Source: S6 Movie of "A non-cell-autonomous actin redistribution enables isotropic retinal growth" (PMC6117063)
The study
The authors use 3D imaging and theory to ask how the retinal neuroepithelium of the zebrafish embryo, a cup-shaped pseudostratified tissue, grows while cells proliferate, and how cell height, actin, nuclear position and tissue shape relate to each other.

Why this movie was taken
It is a drug experiment, in an embryo without the hdac1 mutation used elsewhere in the study. The embryo was kept in 175 µM Rockout, a Rho-kinase (ROCK) inhibitor, from the start of the movie to its end. Nuclei carry Tg(H2AF/Z::GFP) (magenta); actin is labelled with injected SiR-actin (green). Single panel, live light sheet time lapse, one view of the eye with the lens in the middle of the retinal tissue; the basal side of the retina faces the lens and the apical side faces outward. Printed clock (h:min) runs from 00:00 to 11:30, labelled 32.0 to 43.5 hpf; 48 frames, so about 15 min apart (inferred). Scale bar 50 µm.

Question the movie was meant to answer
During ROCK inhibition, what happens over time to the actin signal, the positions of nuclei, cell division, and the thickness and shape of the retinal tissue?

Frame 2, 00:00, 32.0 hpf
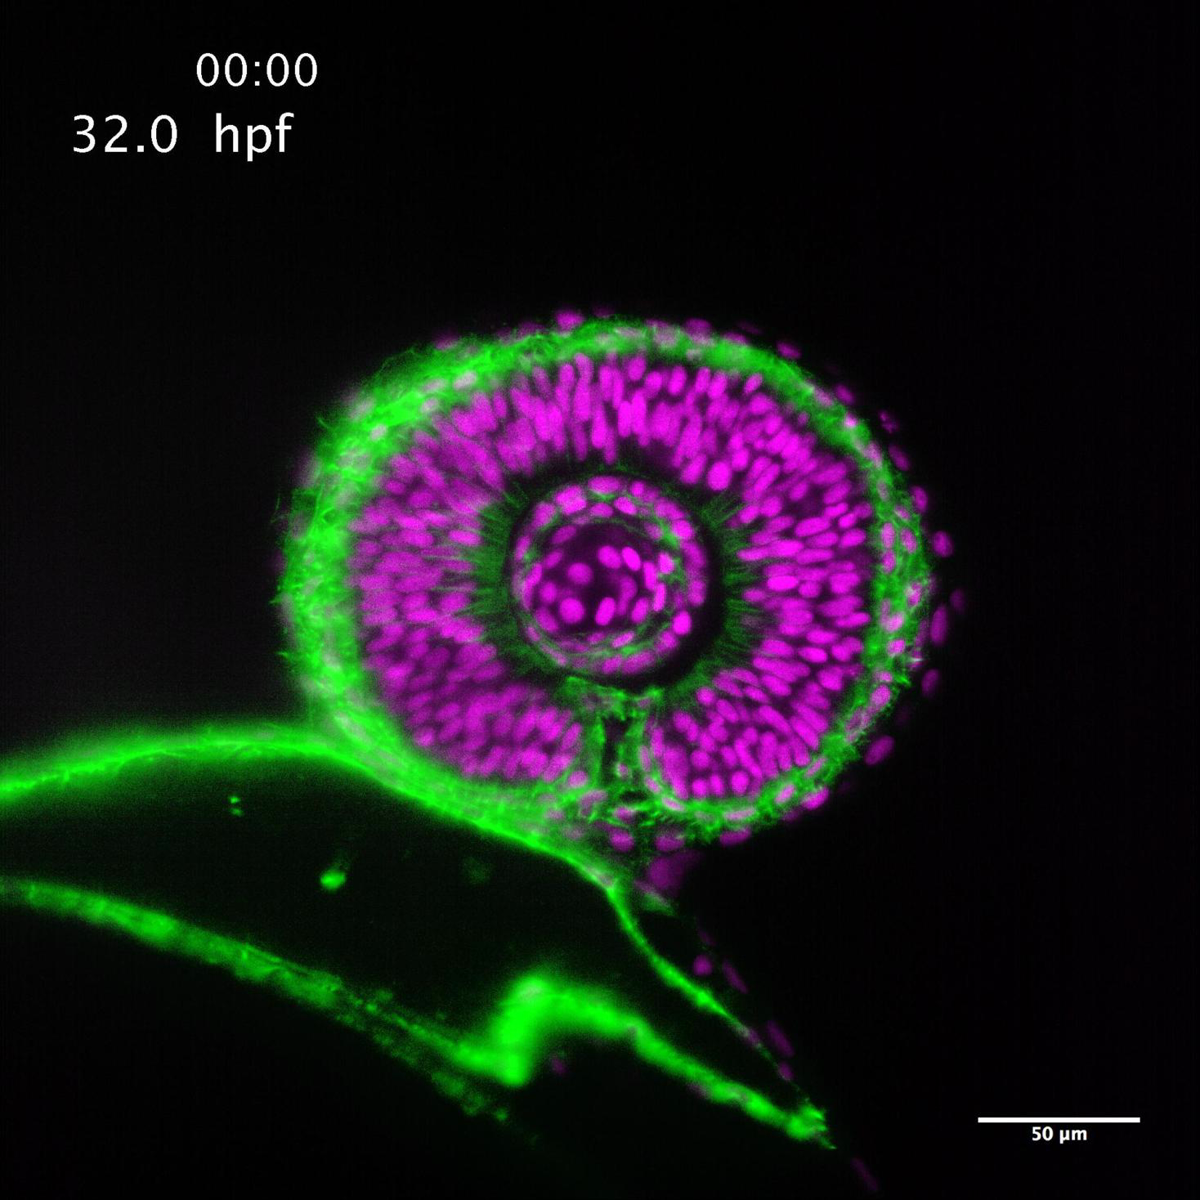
The retinal neuroepithelium is a cup of elongated progenitors wrapped around the lens, each normally spanning from its outward-facing apical surface to its lens-facing basal surface. Nuclei occupy different depths, so one cell layer looks many layers thick. In zebrafish retina generally, nuclei move to the apical surface to divide, and daughter nuclei then spread back inward. Actin with myosin supports cell borders and basal processes, and ROCK promotes myosin contractility, so Rockout tests what that contractility contributes to nuclear position, division and tissue shape.

At the start of treatment the epithelium is intact and orderly. H2AF/Z-labelled nuclei are densely packed and mostly elongated along the apicobasal axis, as expected of crowded, slender cells. They stop short of the lens, leaving a basal zone roughly 10 µm deep that SiR-actin marks with fine radial stripes, probably the lateral cortex of the basal processes. The retinal wall is about 50 µm thick. The open optic fissure interrupts the cup, its margins outlined by actin. The strong outer actin band contains nuclei of its own, so it probably includes pigment epithelium and periocular cells and cannot be read purely as retinal apical actin. No mitotic figure is unmistakable here. This frame serves as the baseline, before any visible drug response.

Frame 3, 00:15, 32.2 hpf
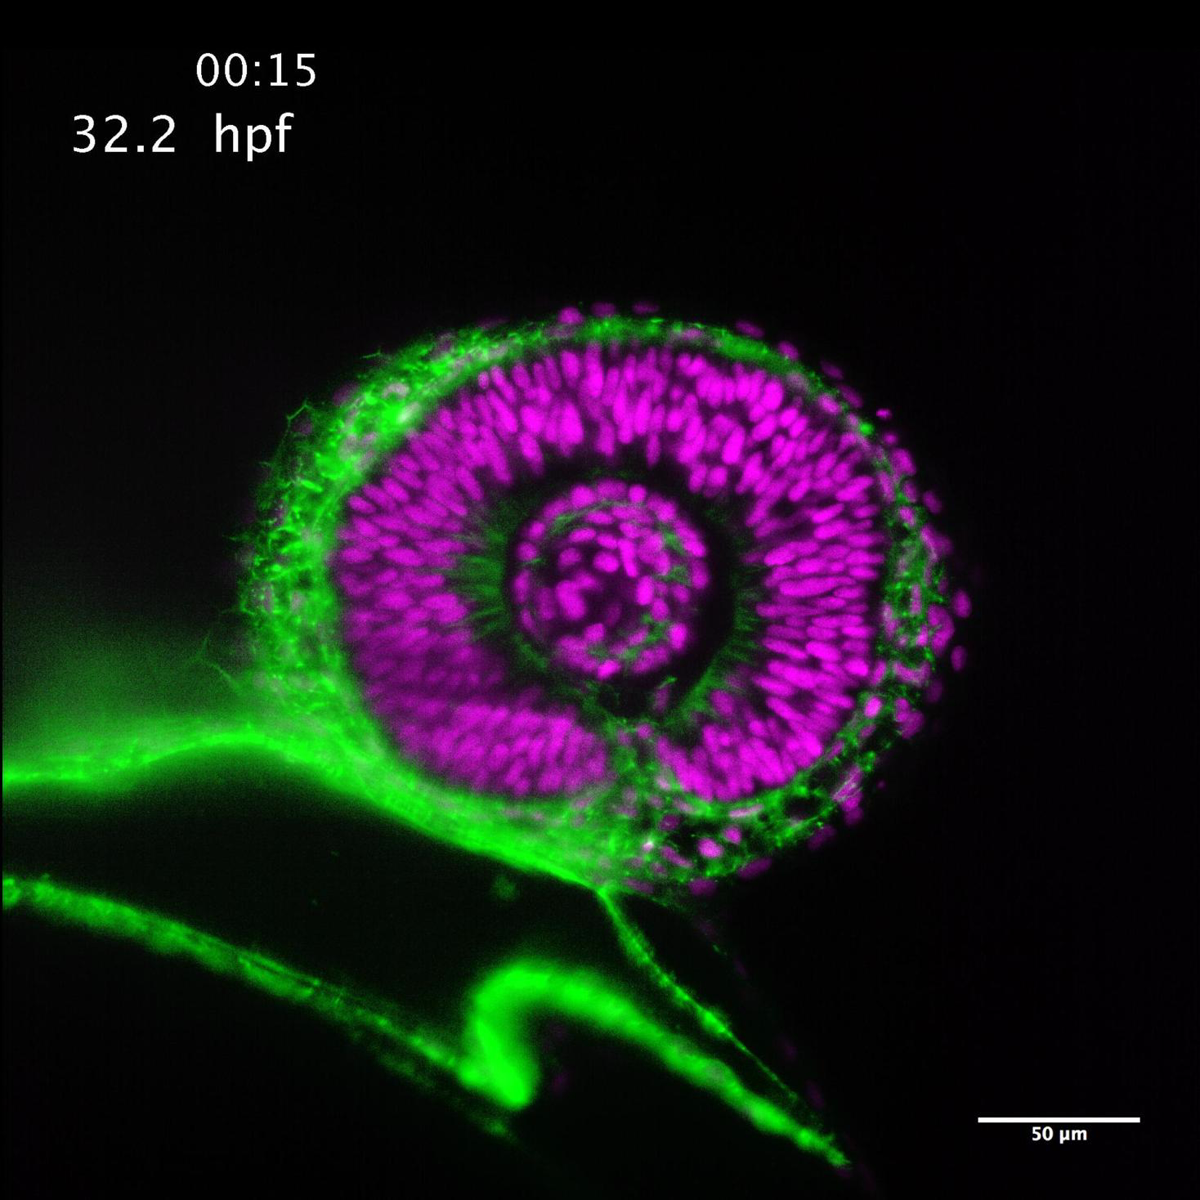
The retinal neuroepithelium keeps its architecture through the first quarter hour of ROCK inhibition. Its H2AF/Z-labelled nuclei are still crowded and elongated along the apicobasal axis, the wall is still about 50 µm thick, and a basal zone without nuclei still faces the lens. Crowding and cell adhesion probably hold slender progenitors in shape even if contractility has begun to fall.

The clearest difference is outside the retina, where the compact actin band has become a looser mesh with thin, spiky protrusions around separate nuclei. Lower ROCK activity commonly loosens contractile bundles and favours protrusion, so an early drug response in periocular cells is plausible. However, the lens interior and optic fissure also appear in a different section: more nuclei fill the lens, and the open fissure gap is replaced by actin-rich cells. A shift in tissue or focal plane could therefore explain much of this, including the fainter basal actin stripes, and fissure closure cannot be inferred.

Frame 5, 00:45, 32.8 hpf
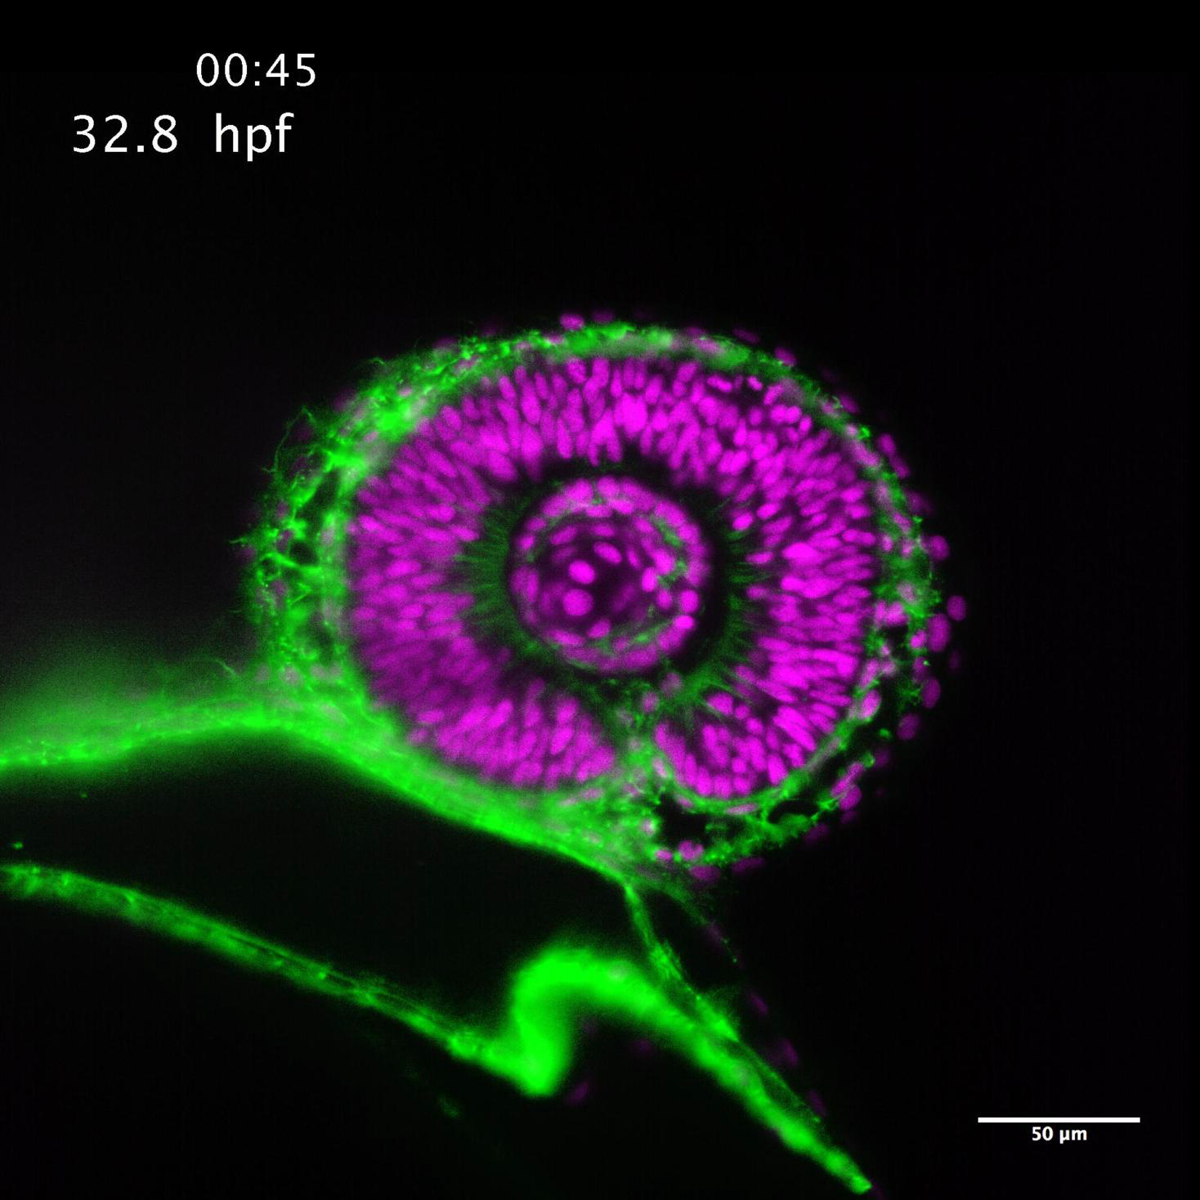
The retinal neuroepithelium is still dividing 45 minutes into ROCK inhibition. Along the outer, apical edge on the side away from the fissure, two compact, bright H2AF/Z bars about 11 µm apart now lie just inside the actin rim, where only ordinary nuclei stood 15 minutes earlier. Their condensed, plate-like form and apical position fit mitotic chromosomes, so some progenitors have still brought their nuclei to the apical surface and entered mitosis. One section cannot tell whether the bars are sisters or two separate mitoses.

The overall architecture holds. On the side away from the head tissue, more nuclei look short or oval and less evenly aligned than at 00:15. Reduced cortical tension could do this, but an oblique section would give the same look, and the lens has again changed section. The wall is still about 50 µm thick. Fine SiR-actin stripes remain clear in the lens-facing basal zone, so their earlier faintness probably reflected the section and not loss of basal actin.

Outside the retina, periocular cells now border larger actin-free spaces, first beside the fissure and then along the head-facing side. Reduced cohesion or contractility is plausible, as is a section through looser mesenchyme. Actin-rich cells still occupy the fissure, whose margins remain separate.

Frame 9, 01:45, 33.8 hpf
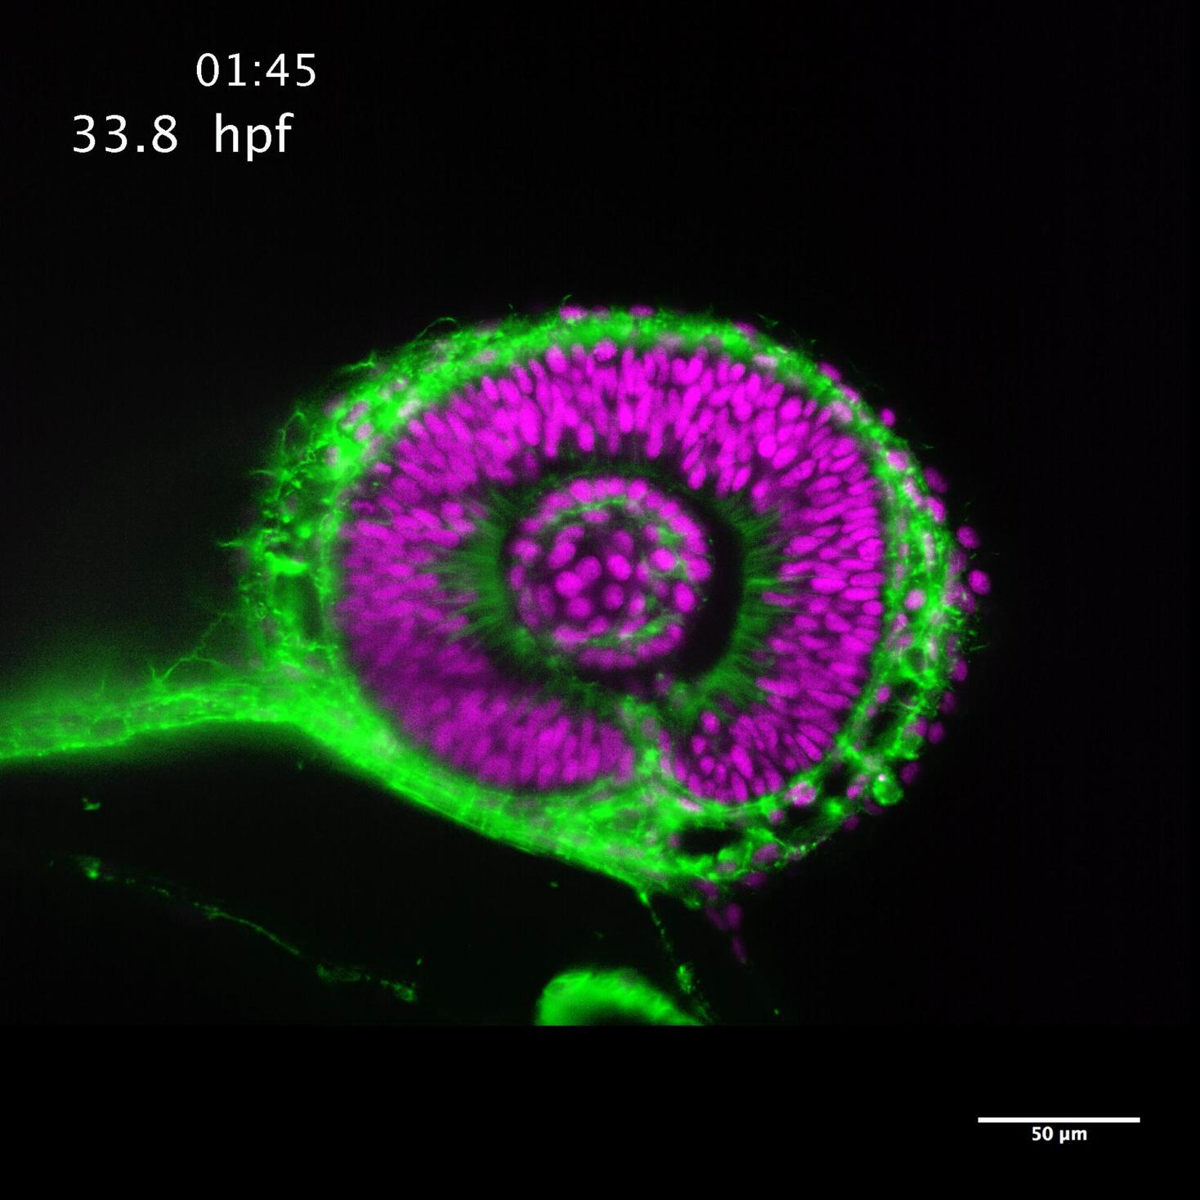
The retinal neuroepithelium holds its radial organisation and goes on cycling through this second hour of ROCK inhibition. H2AF/Z-labelled nuclei on the side away from the head are again slender and aligned apicobasally, so the earlier suggestion of lost radial order is not supported and probably reflected an oblique section. At 01:15 one rounded nucleus at the apical edge opposite the fissure carries clumped chromatin, as in prophase or prometaphase, and a similar round nucleus sits at that edge at 01:45.

The lens-facing zone without nuclei is about 12-15 µm deep away from the head, little different from 00:45, and looks somewhat deeper on the head-facing side. Its SiR-actin stripes are stronger, while the wall remains about 45-50 µm thick. The stripes brighten together with the periocular actin, a new lens section and a wider gap beside the lens, so repositioning is a safer explanation than nuclei withdrawing from the basal processes.

Periocular cells stay loosely meshed and spiky, and some now appear rounder with cortical actin around the open spaces, consistent with altered contractility but also affected by section. The fissure margins remain separate.

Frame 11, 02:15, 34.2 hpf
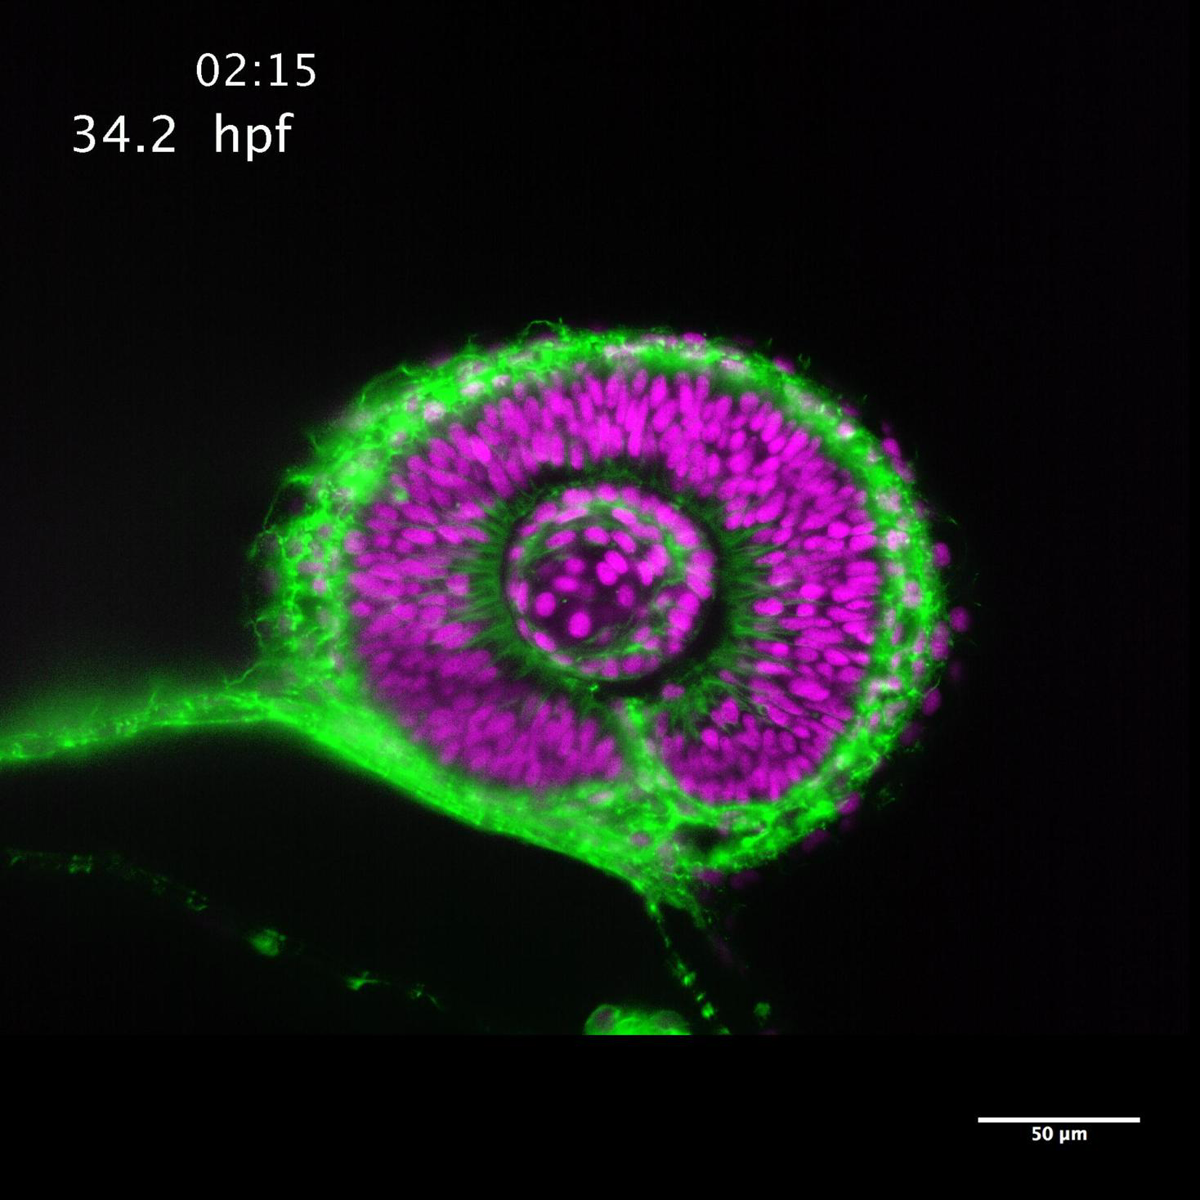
The retinal neuroepithelium still stands as a roughly 45-50 µm wall on both lens flanks, but its nuclei look less tightly ordered on the side away from the head. H2AF/Z-labelled nuclei there are shorter, more oval and more widely separated, and near the fissure SiR-actin outlines run between them, probably the lateral cortices of neighbouring progenitors. Weaker cortical contractility could let nuclei round up and spread. However, order was unchanged at 02:00 and altered only by 02:15, together with a new lens section and a shifted eye, so an oblique cut explains it equally well.

The lens-facing zone has returned to about 10-13 µm, with its radial actin stripes intact, so nuclei had not lastingly withdrawn from the basal processes. Most of the open spaces among periocular cells are also gone from view, which weakens the earlier suggestion of lost cohesion, although spiky protrusions persist. The fissure margins remain separate, and no mitotic figure is certain.

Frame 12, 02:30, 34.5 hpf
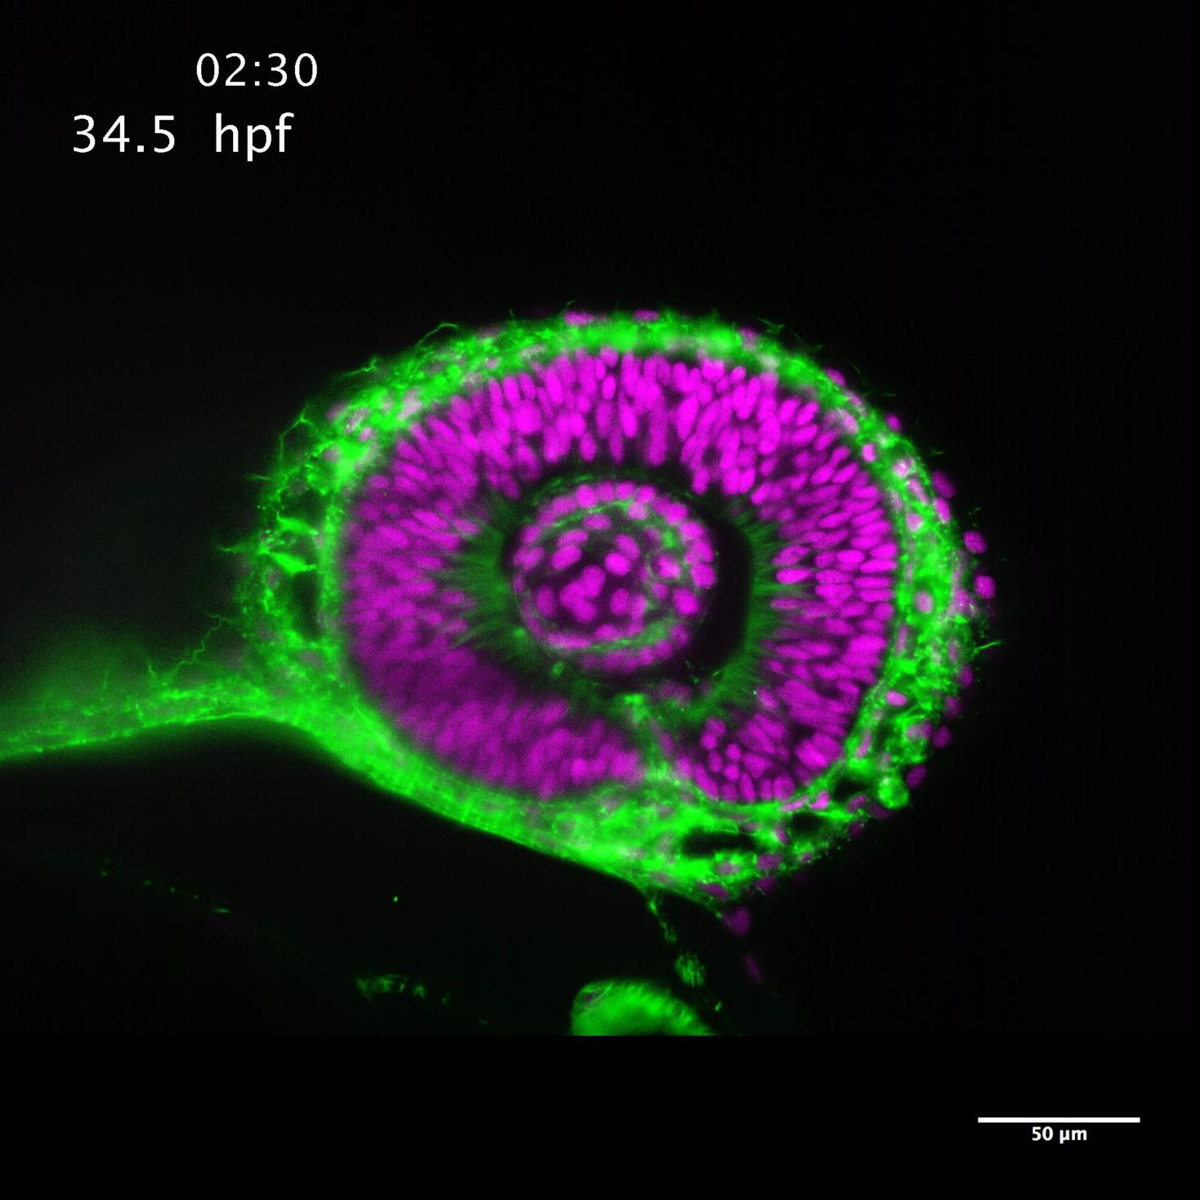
The retinal progenitors still hold their radial, pseudostratified order two and a half hours into ROCK inhibition. On the side away from the head, H2AF/Z-labelled nuclei are again slender and aligned apicobasally, and the actin outlines that ran between nuclei near the fissure are no longer distinct, so the looser packing at 02:15 was most likely an oblique cut and not rounding from lost cortical tension. The wall remains about 45-50 µm thick. SiR-actin stripes persist in the basal zone and are as bright as at any time so far, so the drug has not yet reduced this basal actin. The zone is about 8-11 µm deep away from the head and somewhat deeper on the head-facing side.

As at 01:45, slender nuclei coincide with a wide gap beside the lens and with open spaces among periocular cells. These features come and go together, which points to repeated repositioning of the eye, so the spaces say little either way about periocular cohesion. One rounded cell with strong cortical actin lies outside the retina near the fissure; reduced contractility or adhesion could produce it, but section could too. The fissure margins remain separate. A broad, bright nucleus at the apical edge opposite the fissure could be entering division, but is not certain alone.

